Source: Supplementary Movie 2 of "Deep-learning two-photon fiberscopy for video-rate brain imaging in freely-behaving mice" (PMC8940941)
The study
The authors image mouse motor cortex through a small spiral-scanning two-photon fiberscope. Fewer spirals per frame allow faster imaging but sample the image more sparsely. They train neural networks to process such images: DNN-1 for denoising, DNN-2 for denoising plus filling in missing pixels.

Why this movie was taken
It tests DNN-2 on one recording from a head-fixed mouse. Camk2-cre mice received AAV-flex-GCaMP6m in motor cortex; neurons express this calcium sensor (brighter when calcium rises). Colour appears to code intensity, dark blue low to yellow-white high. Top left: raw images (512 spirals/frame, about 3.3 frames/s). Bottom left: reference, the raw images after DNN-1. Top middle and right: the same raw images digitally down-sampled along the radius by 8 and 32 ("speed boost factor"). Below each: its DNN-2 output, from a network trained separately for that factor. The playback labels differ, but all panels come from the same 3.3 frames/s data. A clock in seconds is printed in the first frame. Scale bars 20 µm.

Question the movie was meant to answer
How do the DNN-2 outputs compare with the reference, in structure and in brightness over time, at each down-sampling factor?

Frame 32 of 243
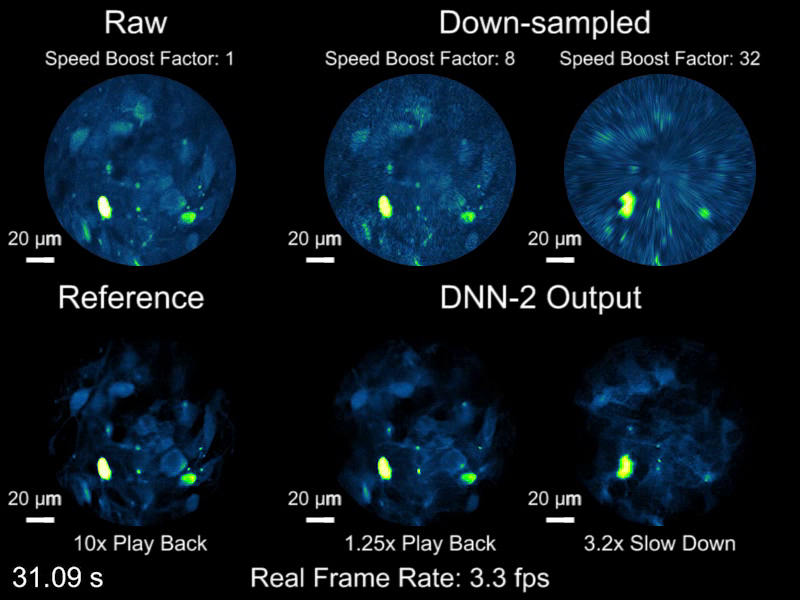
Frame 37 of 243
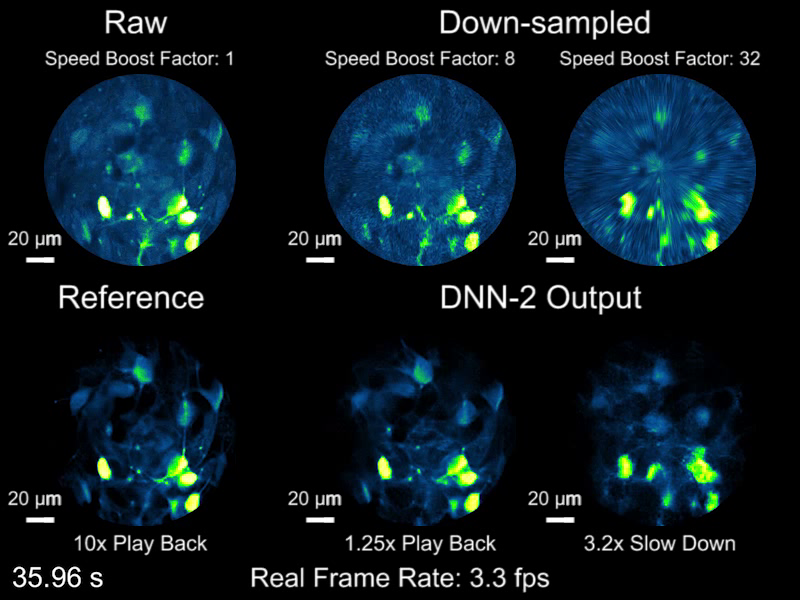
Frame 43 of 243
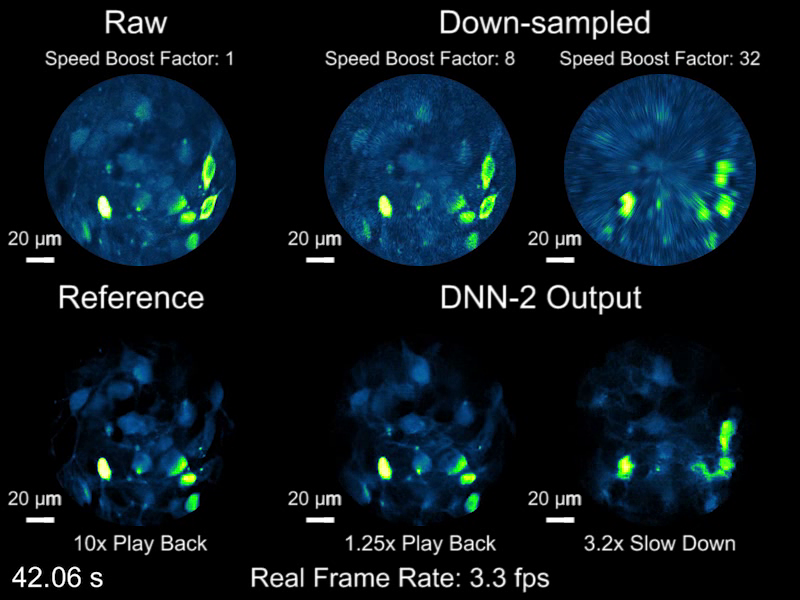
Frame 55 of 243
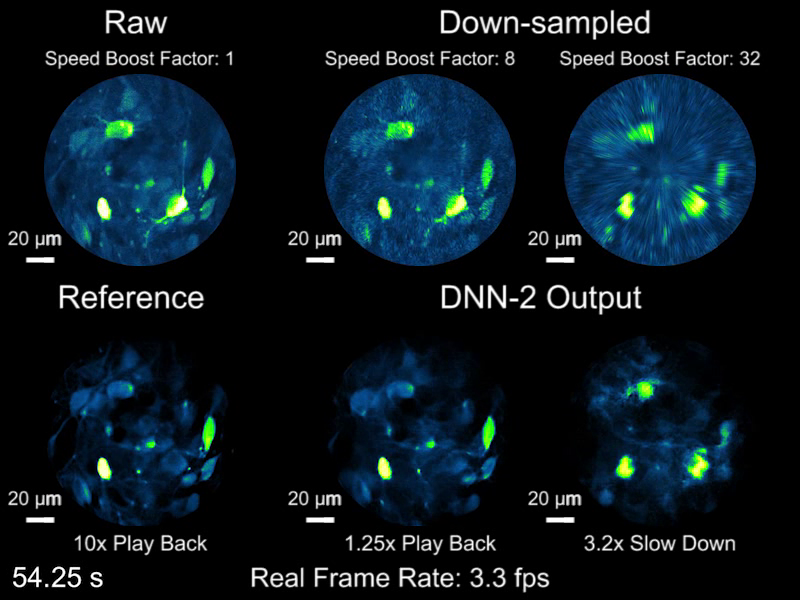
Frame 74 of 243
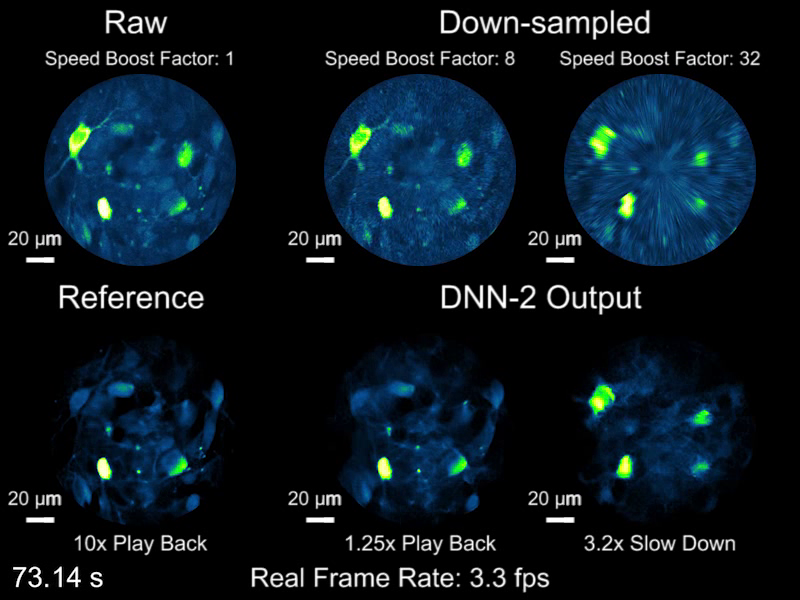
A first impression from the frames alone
A branching process is active without the nearby soma, and silent when that soma fires with its own dendrites. The branches light near 21, 36, 118, 155 and 213 s. At 118 and 213 s the touching soma does not newly fire. At 54 and 126 s it fires with its vertical and oblique processes while the branches stay dark. They therefore behave as a separate compartment. They may belong to an out-of-plane neuron, or may carry local dendritic calcium events; the movie cannot separate these.

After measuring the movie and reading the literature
Lone active branches probably belong to another, blurred neuron
In one recording, thin branches that flashed five times independently of a bright nearby nerve cell are probably the arms of another nerve cell slightly out of focus, since a faint patch of the same shape appears beside them in all five flashes.

What cannot be tested comes first: there is no z-stack or tracing, so who owns these branches is inferred. It concerns one branch system in one field.

The first reader saw thin branches near the lower edge light without the bright lower-right soma (S), and stay dark when S fired with its dendrites. The pixels agree. The node and its tail have five onsets, at frames 21, 37, 118, 154 and 213. S has eight others; none of the five coincides, though chance would give only 0.5. Better evidence is that the node stays flat in eight of eight S events, and that changes correlate 0.91 between node and tail but 0.09 between node and S. Drift is at most 0.3 px and the signal is in the raw panel. The node does not touch S: it lies about 40 µm away, with S's dendrite passing close by. At 37, S was already bright, so only the onsets separate them.

The reader left open an out-of-plane neuron or local dendritic events. The movie favours the first. What brightens in all five events is one connected figure: a diffuse patch with arms running down, right and up. A haze pattern learned from four events recognises the fifth better than any of 213 other frames, five times of five. That is what a pyramidal cell cut slightly off its centre would look like.

Several measurements weaken this. Another cell, N, overlaps the haze and fires without the branches near 1, 65, 174 and 185, and its pattern resembles the haze (r 0.43); a further source lights the area at 228. By amplitude alone, 1-6 unrelated frames match or beat each event. Single-event fits are poor, and a simple detector caught the haze in two of five. After fitting N alongside, four of five held-out events still exceed every other frame and the fifth all but one. So the haze is real and goes with the branches; that it is a soma remains inference, and a silent soma with blurred active dendrites is possible.

The source paper partly shows this. Supplementary Fig. 6 appears to be this field, and the authors' segmentation outlines the node-and-tail as a component separate from S, with a body above it matching N. No trace or comment is given. Papers already warn that other labelled cells mimic local dendritic signals (PMC6974354; PMC8815790), and in motor cortex independent dendritic events are rare (PMC6821494). Real observation, ordinary explanation. A caution for users: the reference panel trails the raw panel by several frames.

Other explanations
1. Local dendritic events in an out-of-plane neuron whose soma stays silent, the haze being blurred dendrites: about 11%. For: haze faint and not cleanly soma-shaped. Against: haze and arms in several directions light together in 5 of 5, as a whole-cell event would.
2. The branches belong to neighbour N: about 4%. For: it overlaps the haze; B2 rises slightly at 174 (21 units). Against: at N events B2 and B3 barely change, and N's fitted share in the five branch events is 0.00-0.12 against 0.98-1.49 at 65, 174 and 185.
3. Local events in a branch of S: about 2%. For: S's dendrite passes close to the node. Against: 0 of 5 onsets shared, no lit path from S.
4. Dendrite of the ring-shaped soma: about 1%. It coincides at 154 but no ring soma is seen at 21, 118 or 213.
5. Artefact (drift, display, scatter): about 2%. Drift is at most 0.3 px, the signal is in the raw panel, and 8 of 8 larger S events leave B2 flat.

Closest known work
Nearest: PMC6974354 (opened): states that axons or dendrites of other labelled neurons can produce apparent local signals in single dendrites, and excludes overlapping ROIs. Same pitfall; V1 layer 5, sparse labelling, cells reconstructed. Nothing of principle is left as new here, only one more example.
PMC6821494 (opened): mouse motor cortex; most dendritic transients coincide with global events, independent ones rare. Supports the ordinary reading; single cells were imaged with their soma or trunk.
PMC8815790 (opened): false transients from laterally or axially adjacent neurons and dendrites; an unmixing method.
PMC6664352 (opened): review; putative branch-specific signals may be global events when the trunk is unseen.
PMC8940941 (source, opened): Supplementary Fig. 6 outlines the node-and-tail as its own component.

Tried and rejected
R+G+B as intensity is not monotone in green; redone with R+G. Zero-lag correlation seeded on B1 failed through baseline drift. Single-event Gaussian fits of the haze were unreliable. Haze ROIs were not specific: neighbour N and a source at 228 light them, so pattern matching and a two-component fit replaced them. The first Movie 1 event list included the clock; with it cropped, process A has 5 onsets (80, 95, 102, 165, 272), but its median map mixes several cells, so ownership was not decided.

